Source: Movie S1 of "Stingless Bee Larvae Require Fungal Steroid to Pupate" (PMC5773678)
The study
The authors isolate microbes from the brood cells of the Brazilian stingless bee Scaptotrigona depilis, identify them, describe how they grow in the laboratory, and test their role in larval development.

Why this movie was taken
It is part of the basic description of how one isolate grows. The yeast Zygosaccharomyces sp. strain SDBC30G1, isolated from brood cells, is cultured in 15GF broth at pH 4.5 (15% glucose, 15% fructose, malt extract and yeast extract). It is a single view of one round, clear dish on a black background, in ordinary light with no stain or fluorescent marker. The date and time are printed at lower right, from 10/15/15 08:50 PM to 10/21/15 05:46 PM, about 141 h. No scale bar is visible in the first and last frames, and dish size is not stated. A related still image used an unshaken culture at 30 °C; whether this applies here is not stated. The darkened last frame may be an editing fade.

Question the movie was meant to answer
How do the yeast cells grow and distribute themselves in this broth over several days?

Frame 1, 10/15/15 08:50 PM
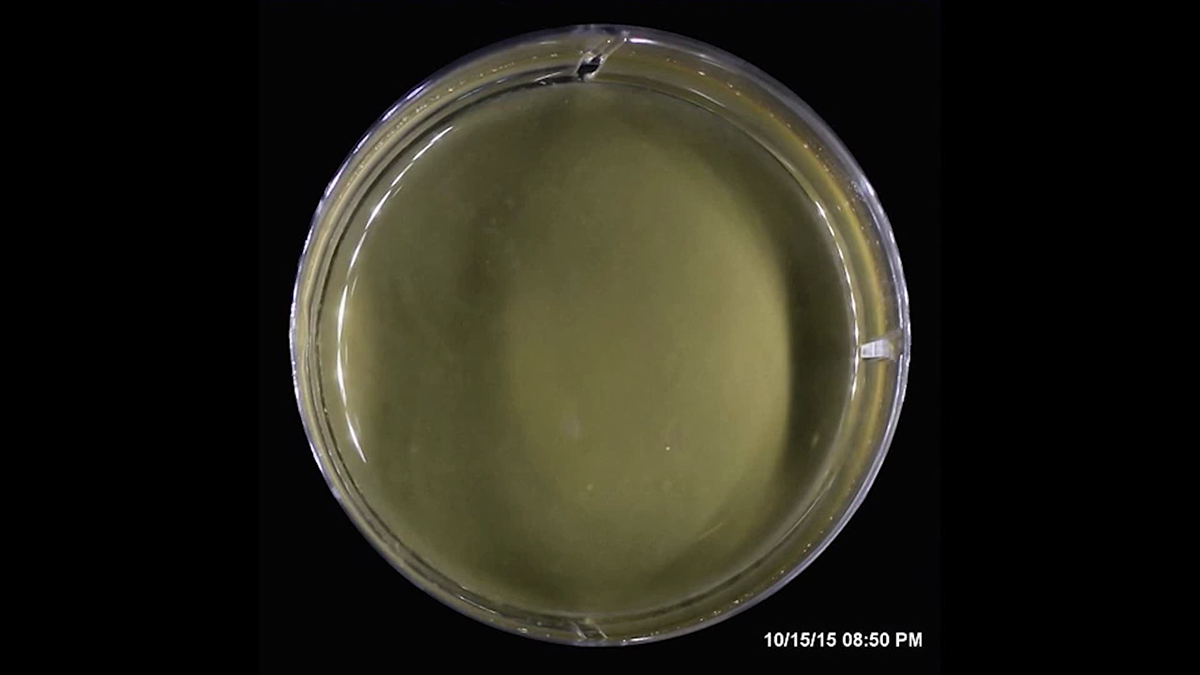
The system is a population of *Zygosaccharomyces* yeast living in broth with 30% sugar, an acidic, osmotically harsh medium that probably resembles the sugar-rich larval food of the bee's brood cells. Other work measured that food at about pH 3.2 and found that this strain grows better in acid [PMC6657851]. Known relatives tolerate such sugar by accumulating glycerol, which balances the outside osmotic pressure and keeps water in the cell, and *Z. rouxii* takes up fructose readily [PMC3699521]. Many also ferment sugar to ethanol and CO2 even when oxygen is present. Yeasts bud and cannot swim, so in still liquid their distribution depends on sinking or floating, clumping, gas bubbles, convection and whether daughters stay attached. *Zygosaccharomyces* from stingless bee brood cells form pseudohyphae, chains of attached cells, in glucose-rich medium [PMC10450959], so cohesive masses are a real possibility here. Oxygen enters from the surface, which could favour a film there. The movie asks which of these patterns this isolate builds over about six days.

At the start, the yeast has formed no recognisable colonies, surface film or patterned sediment. The broth looks nearly uniform and slightly cloudy, but malt extract may contribute to that haze, so it does not measure cell density. The broad pale oval is probably lighting rather than a yeast patch. A few tiny specks could be clumps, bubbles or particles. Single cells are too small to see here, so only cell masses dense enough to scatter light will reveal growth.

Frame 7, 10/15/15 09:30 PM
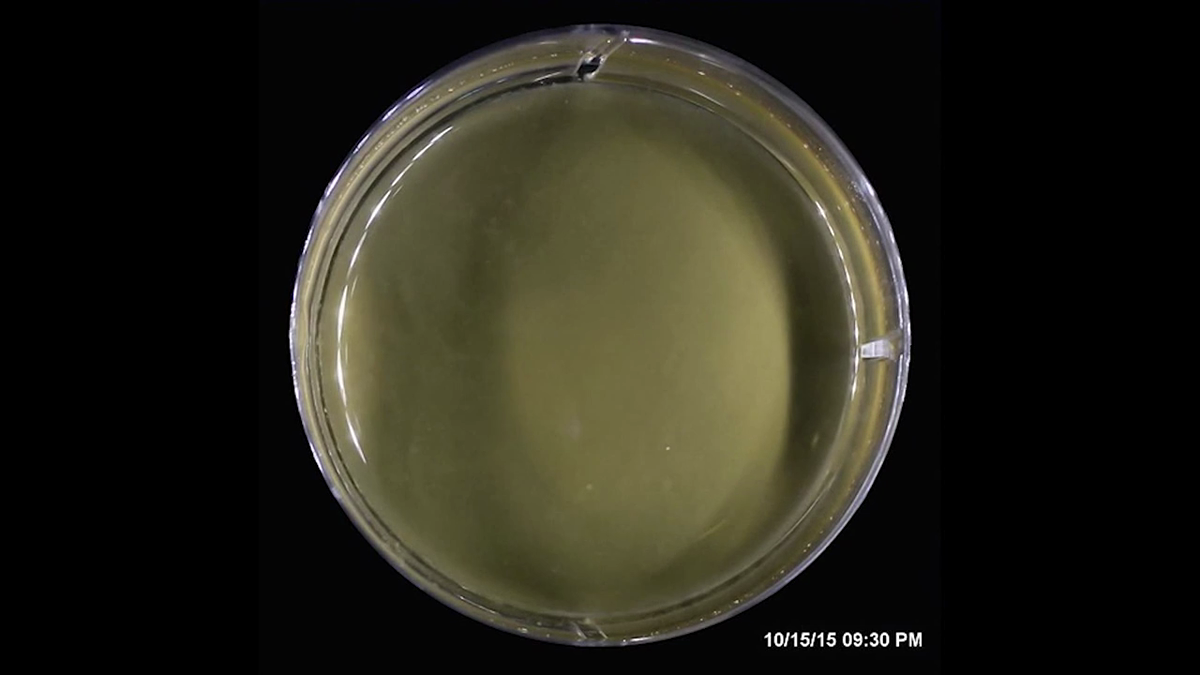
The yeast population has not visibly changed in these 40 minutes: the broth keeps the same haze, no clump, film or sediment has appeared, and the few specks stay where they were. That is expected, because sugar-tolerant *Zygosaccharomyces* generally need hours per division in media this concentrated, so less than one doubling probably fits in this window. Freshly transferred cells may also still be in lag phase, building up glycerol and sugar transporters before they bud, but the movie cannot show this.

The stationary specks argue against strong currents or vigorous gas release, although specks stuck to the plastic would stay put anyway. Single yeast cells could be settling unseen: at a few micrometres across, they sink only slowly through dense sugar solution. The unchanged pale oval fits the earlier reading that it comes from lighting, not from a growing patch of cells.

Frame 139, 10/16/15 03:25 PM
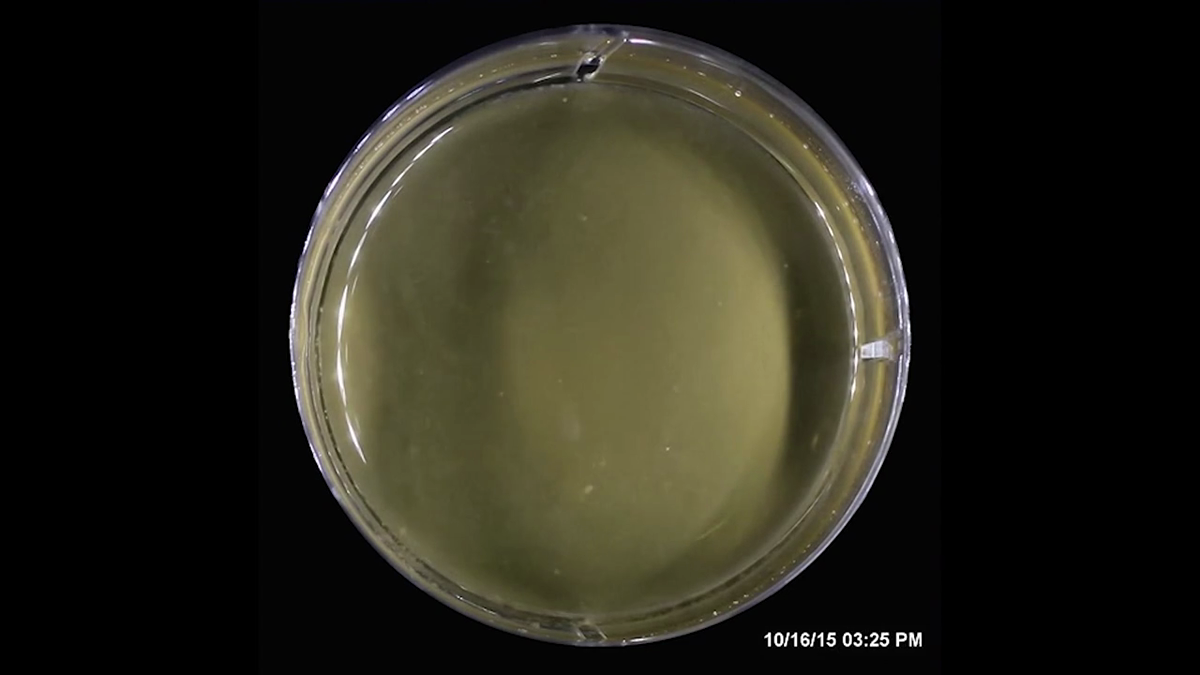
The yeast is probably beginning to grow as separate local clusters rather than as an even suspension. Over these 18 hours, a handful of tiny pale specks become visible at scattered sites, mostly from the early morning on, and one of them, a faint clump, lies against the dish wall by late morning. They then slowly become clearer, while a speck already present at the start grows into a small irregular clump. During the last eight hours the specks shift by no more than about 0.3% of the dish width, so the broth is nearly still. Fixed position and gradual gain are what I would expect if daughter cells stay beside their mothers, for example as pseudohyphae, until the mass scatters enough light. Position alone cannot tell whether these clumps lie on the floor or hang in quiet liquid. The hours without visible change fit lag plus early doublings below the detection limit.

Small CO2 bubbles or settling particles could look similar, and the bright new dot at the rim looks like a bubble or condensation droplet. The broth's haze does not visibly thicken, so there is no sign yet of dense free-floating growth, and no surface film has formed.

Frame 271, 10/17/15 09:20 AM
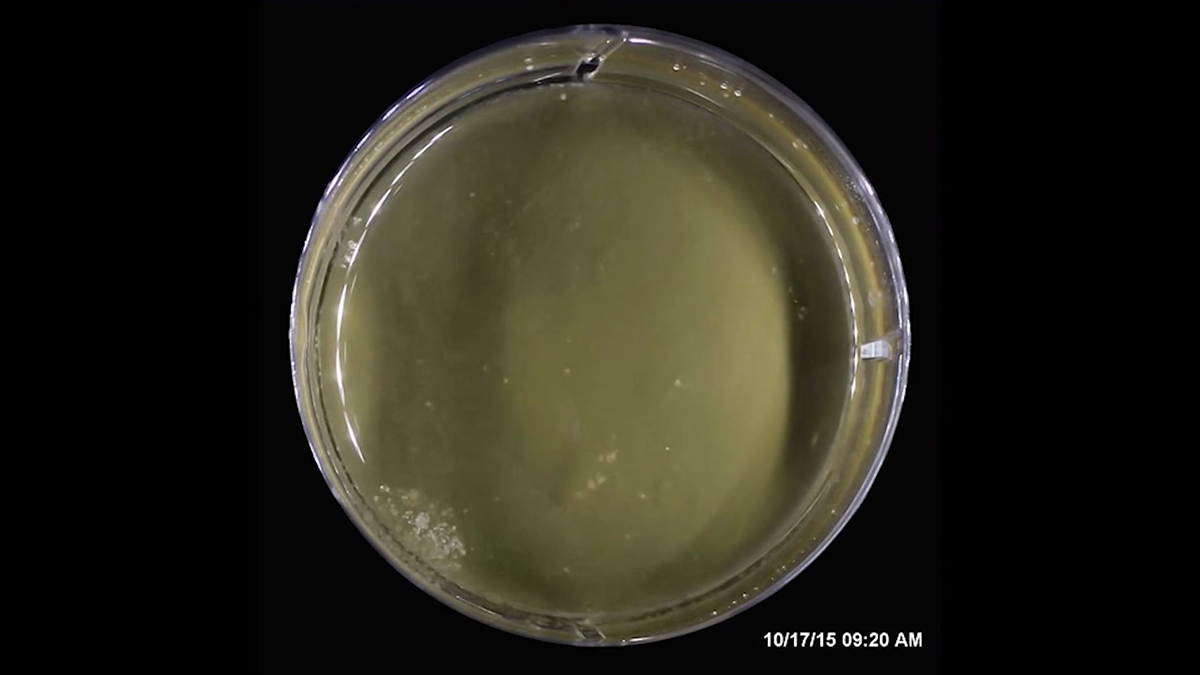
The yeast is now building a dense aggregate against the dish wall, apparently at or near the liquid surface. The clump that was just visible there at the start of the interval gains neighbours by evening and becomes a granular patch that spreads along the wall and inward, with its clearest gain after midnight. That is what repeated doubling looks like if daughters stay together. Smaller clumps in the open broth also enlarge, and a second small patch appears farther along the same wall late in the evening. The meniscus may favour cells there by trapping floating clumps and supplying oxygen.

Bright white points develop within the patch from about 3 AM. They could be CO2 bubbles held among fermenting cells or cell masses emerging into air; this view cannot separate the two.

Open-broth clumps that were still earlier now drift in roughly the same direction, by about 1 to 2% of the dish width over the interval, while one bright speck stays put. The moving clumps are probably afloat, and the still one is probably stuck to the plastic. The broth between them shows no clear gain in haze.

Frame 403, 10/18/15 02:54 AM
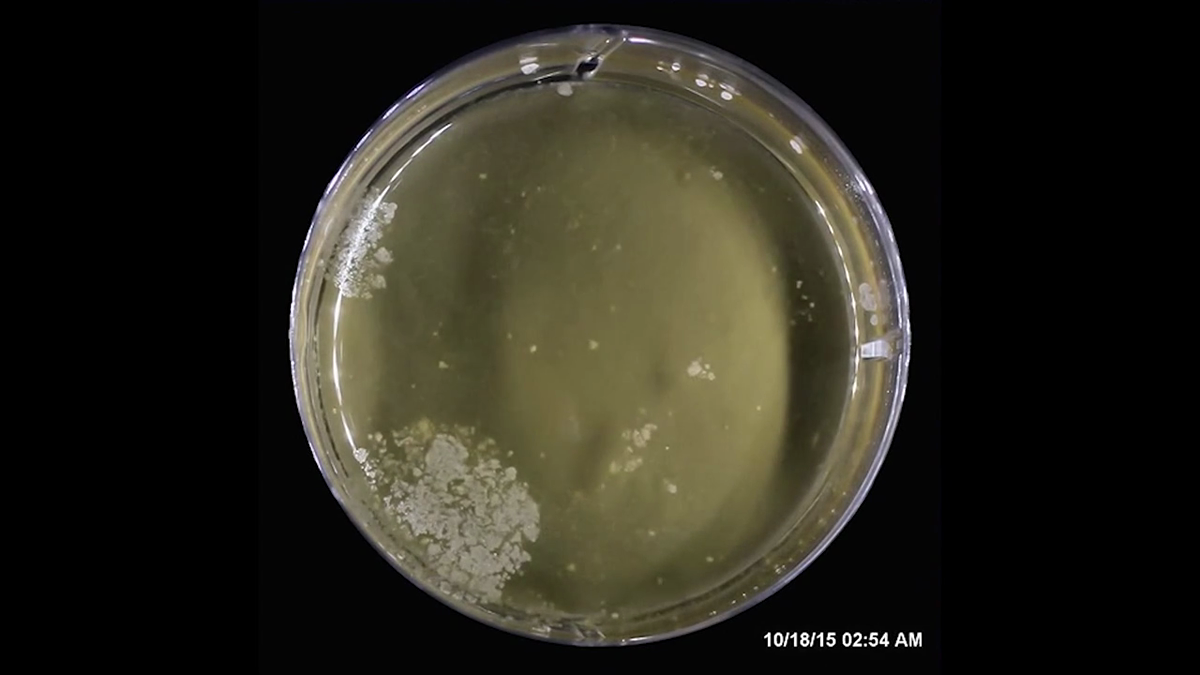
The yeast is turning its wall-side aggregate into a floating raft, the beginnings of a surface film. Separate granules enlarge steadily and merge into matt, pale plates divided by narrow gaps, while the patch extends inward and its neighbour spreads along the wall. The bright points mostly persist and broaden into these plates, which favours cell masses emerging into air over CO2 bubbles. Yellower clumps at the inner edge are probably still wet or submerged.

The raft's recognisable lobe and many open-broth clumps move away from the wall, supporting flotation. Clumps nearer the raft move about 6% of the dish width, those near the opposite wall less than 2%, which fits a growing raft pushing the surface better than a uniform current. In *S. cerevisiae* flor yeasts, a hydrophobic Flo11 wall protein is thought to make cells aggregate and trap CO2, so that the mass rises and forms a film [PMC6167421]; something similar may act here. The dense sugar broth, and the lipid droplets these brood-cell yeasts store [PMC10450959], could also add buoyancy, but that is a guess.

Several rim spots swell into opaque discs and are probably colonies on wet plastic, whereas the earliest bright dot does not swell and still looks like a droplet. The broth still shows no clear clouding.

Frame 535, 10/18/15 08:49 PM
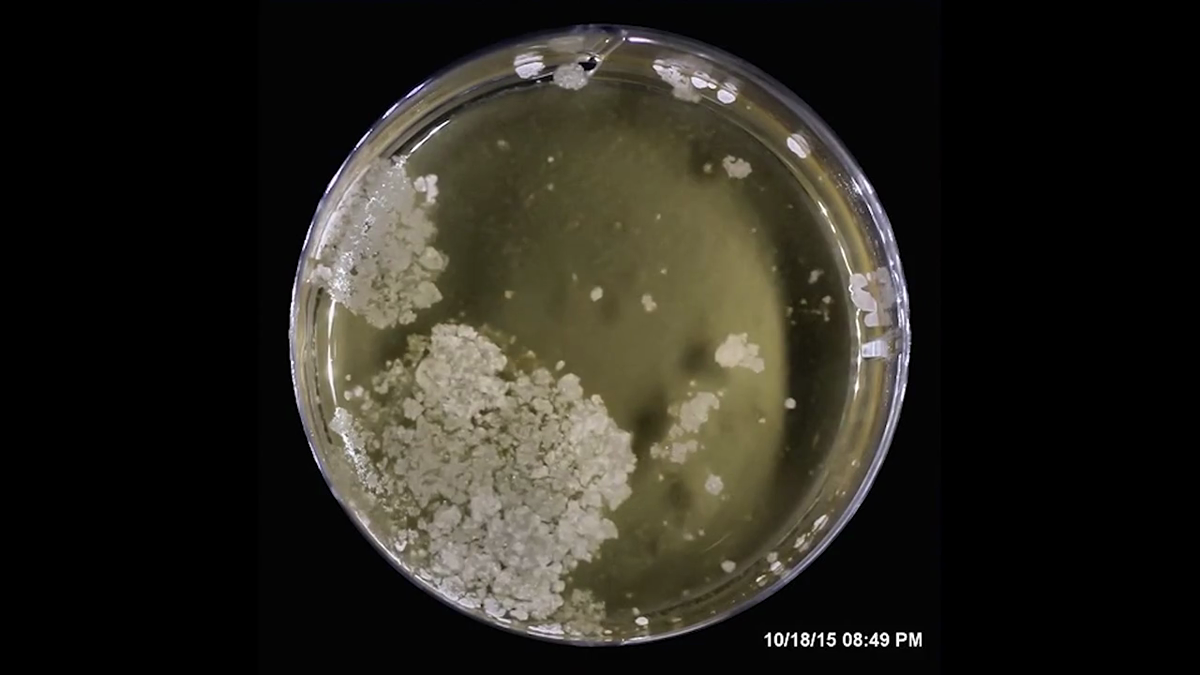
The yeast is expanding its surface film mainly from within. The main raft's edge advances at a nearly steady pace, while its recognisable lobe both widens and rides away from the wall. Plates throughout the raft enlarge and crowd into thicker, knobbly relief, so budding is probably occurring across the layer, where cells have air above and sugar below. The second raft also fills in and now nearly meets the first.

Shadows offset from the open-broth clumps darken as the clumps grow, strong support for flotation above the dish floor. These clumps diverge away from the raft, and several nearer ones move farther than distant ones. That favours the growing raft displacing the surface over a uniform current, even though open liquid separates them; an unseen thin film or surface-tension gradient could transmit the push.

Rim patches enlarge and some merge, strengthening the colony reading. The broth still does not cloud, so visible growth remains concentrated in cohesive masses.

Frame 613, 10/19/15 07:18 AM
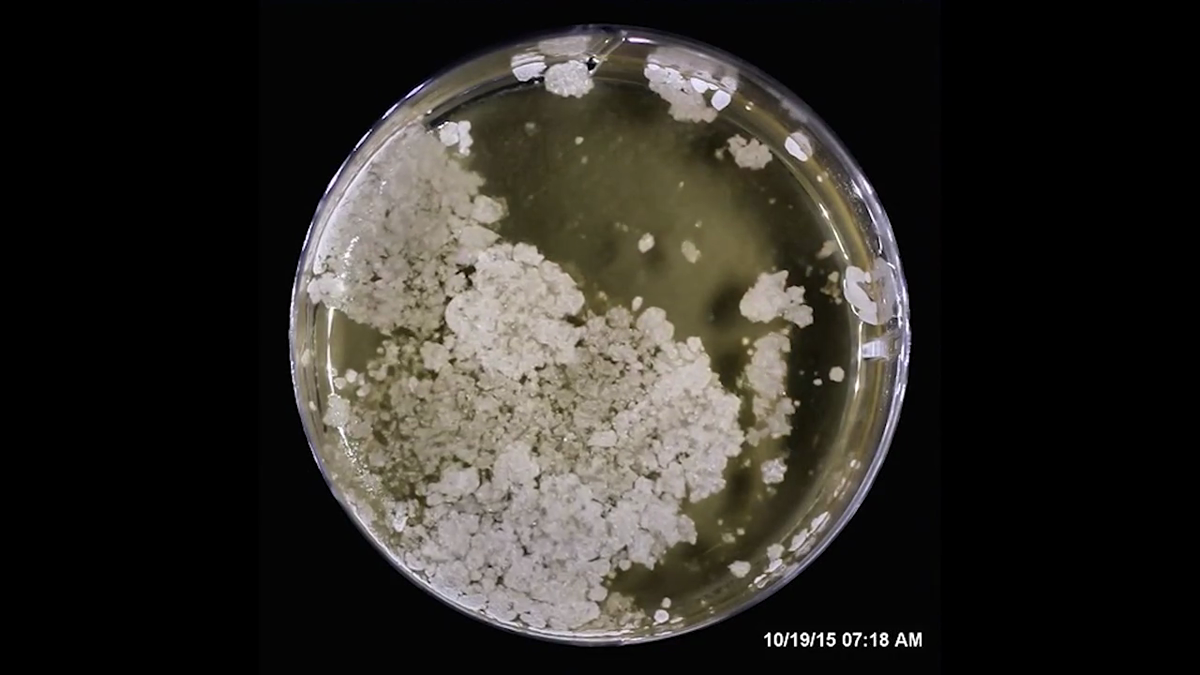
The yeast has joined its two surface rafts, which make contact around 1 AM and then press together into one irregular layer. The main raft's front also speeds up, from about 1.2 to 2.0% of the dish width per hour. That is expected if cells bud throughout the raft, because each interior plate adds to the outward push; growth confined to the edge would more likely advance steadily. In support, interior landmarks spread apart at a nearly constant rate of 5 to 6% of area per hour, a doubling in 12 to 13 hours, and the recognisable lobe becomes about half again as wide while still being carried outward. Free clumps enlarge at a similar pace without merging, so growth rather than gathering explains much of the gain.

The raft drives floating clumps ahead of it. Two loose neighbours are gathered into a band along its front, while a clump near the opposite wall moves much less than those in mid-dish. This compression strengthens the displacement reading over a uniform current.

The second raft loses its glints and becomes more opaque, probably as cells fill the remaining wet gaps. Rim masses spread over adjacent liquid, adding new film margins. Floating, cohesive growth remains dominant, although unseen sediment beneath the raft cannot be excluded.

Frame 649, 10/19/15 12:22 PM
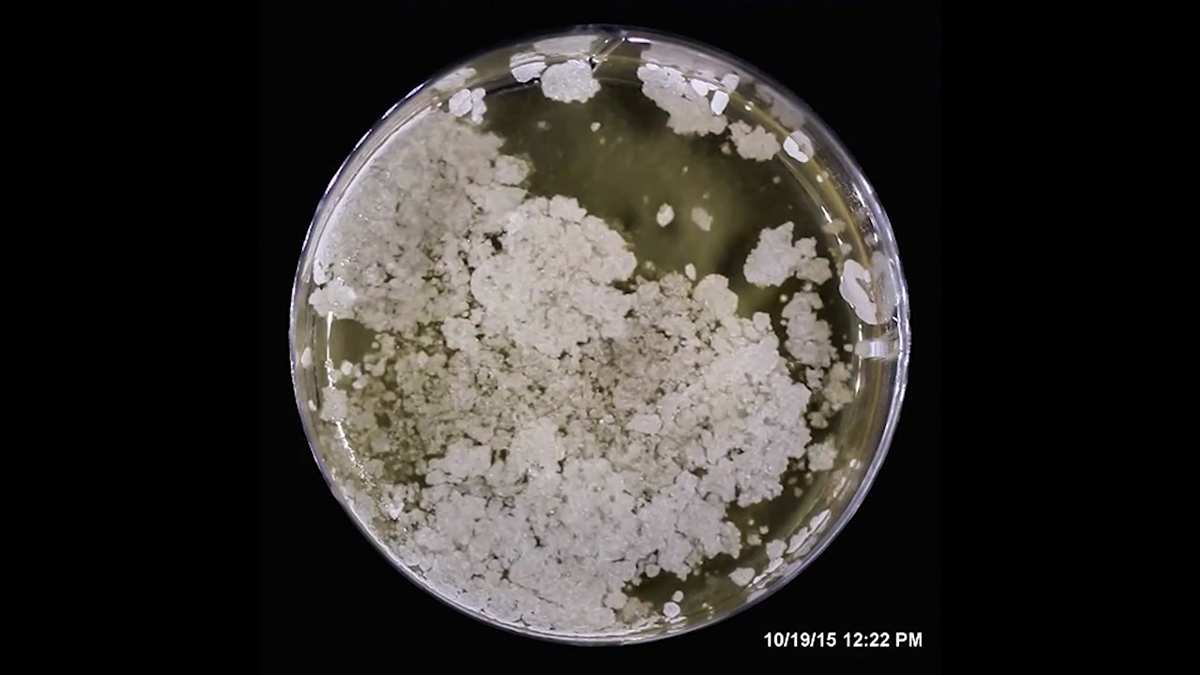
The yeast is now expanding across the whole joined raft, and the displacement pattern shows this more directly. Material by the wall of origin hardly moves, mid-raft plates move farther and the front moves farthest, at a fairly steady pace. The lobe widens by about a fifth in five hours, close to the stretch of the raft overall. Growth confined to the edge would leave interior landmarks in place, so budding throughout the layer is the simpler explanation. Area underestimates cell gain if the film also thickens.

The far wall is becoming a constraint. Floating clumps ahead of the front are squeezed toward it and deflected along it into the remaining open liquid, and one clump nearly reaches an enlarging rim mass. The elongated band breaks into separate pieces, so its clumps were probably only loosely attached.

Many gaps within the raft narrow, although a dark opening near the join of the two rafts persists. The open broth shows no clear clouding.

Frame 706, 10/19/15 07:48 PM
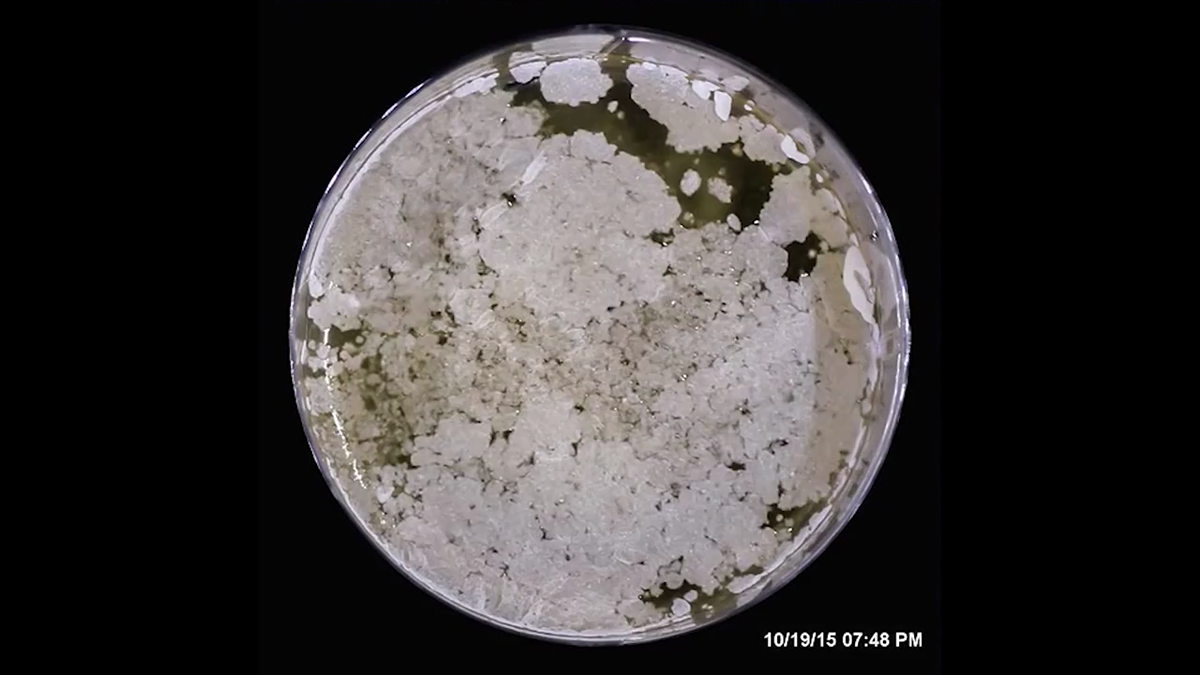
The yeast is running out of free surface, and its film is changing from spreading to packing. The front pins the floating band against the far wall and fuses with it between about 3 and 7 PM, leaving one nearly continuous layer there; its straight-edged tone difference is probably lighting. The large clump beyond the front joins the raft around 5 PM.

Where liquid remains, expansion continues: the lobe pushes into the shrinking pocket and widens by about a fifth, a little slower than before, as crowding would predict. The persistent dark opening narrows while riding with the raft, supporting growth behind it. Elsewhere gaps close to fine seams, and pale ridge-like streaks appear by the lobe's rear edge and near the wall. These may be early folds, as a confined, growing sheet must thicken or buckle. Glints in the seams could be liquid or trapped CO2.

Growth is not uniform, because a sparse area near the wall of origin still shows broth between granules.

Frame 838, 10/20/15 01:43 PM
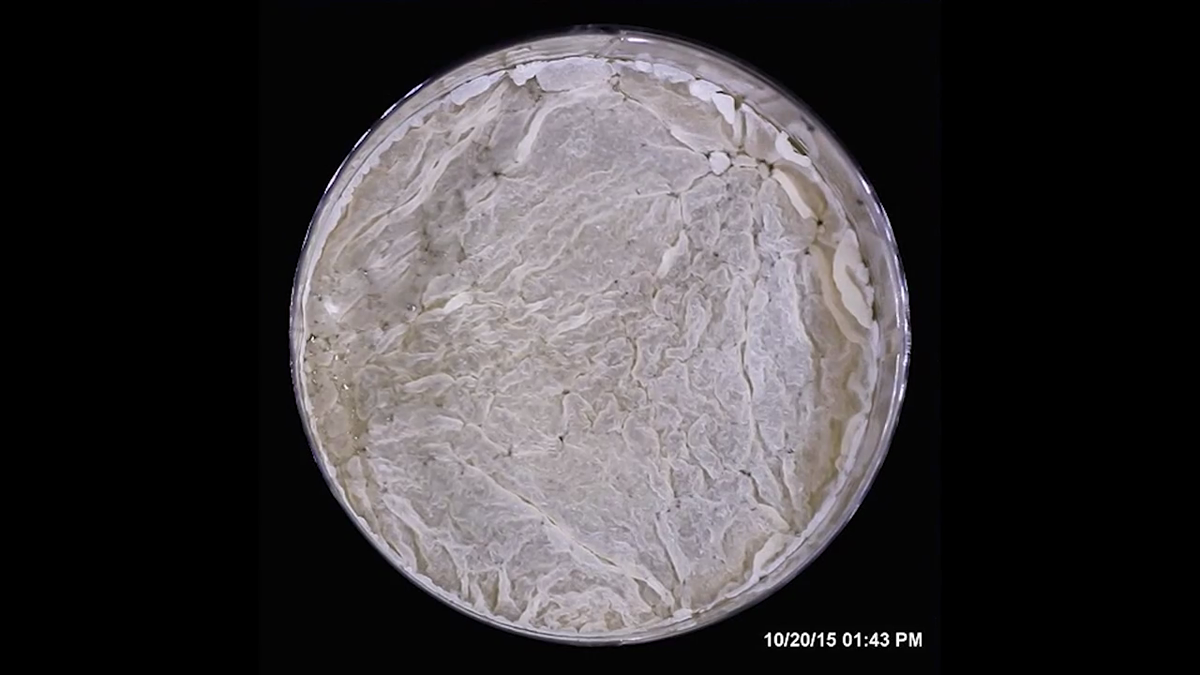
The yeast has covered nearly all the free surface, and its continued growth is now buckling the film. The lobe reaches the masses at the far wall by about 5 AM, the trapped clumps are pinched into the seam, and the last dark pocket there closes by early afternoon.

Folds appear first where the film is already confined, in the second raft beside its wall from about 10 PM, while that pocket is still open. They spread across the centre and toward the far wall through the small hours, until by about 6 AM most of the sheet is lined with shallow ridges. Their relief changes little for a few hours and then starts to grow from about 9 AM, roughly when the last gaps are closing. That order fits growth-driven buckling: while gaps remain, new area can fill them, but once they are gone it must go out of plane. *Vibrio cholerae* pellicles likewise buckle when they become confluent between walls [PMC8157956]. Many ridges on the far-wall side run roughly along that wall, as pushing against it would predict, while central folds are more tangled. The streak behind the lobe persists as a broad fold. Drying should open cracks, but most gaps close; CO2 lifting from below may contribute.

Folding requires a cohesive sheet, so cell adhesion, pseudohyphae or matrix probably transmits the stress. The sparse area near the wall of origin largely fills but remains less folded. The film now hides any broth clouding and probably limits oxygen beneath it.

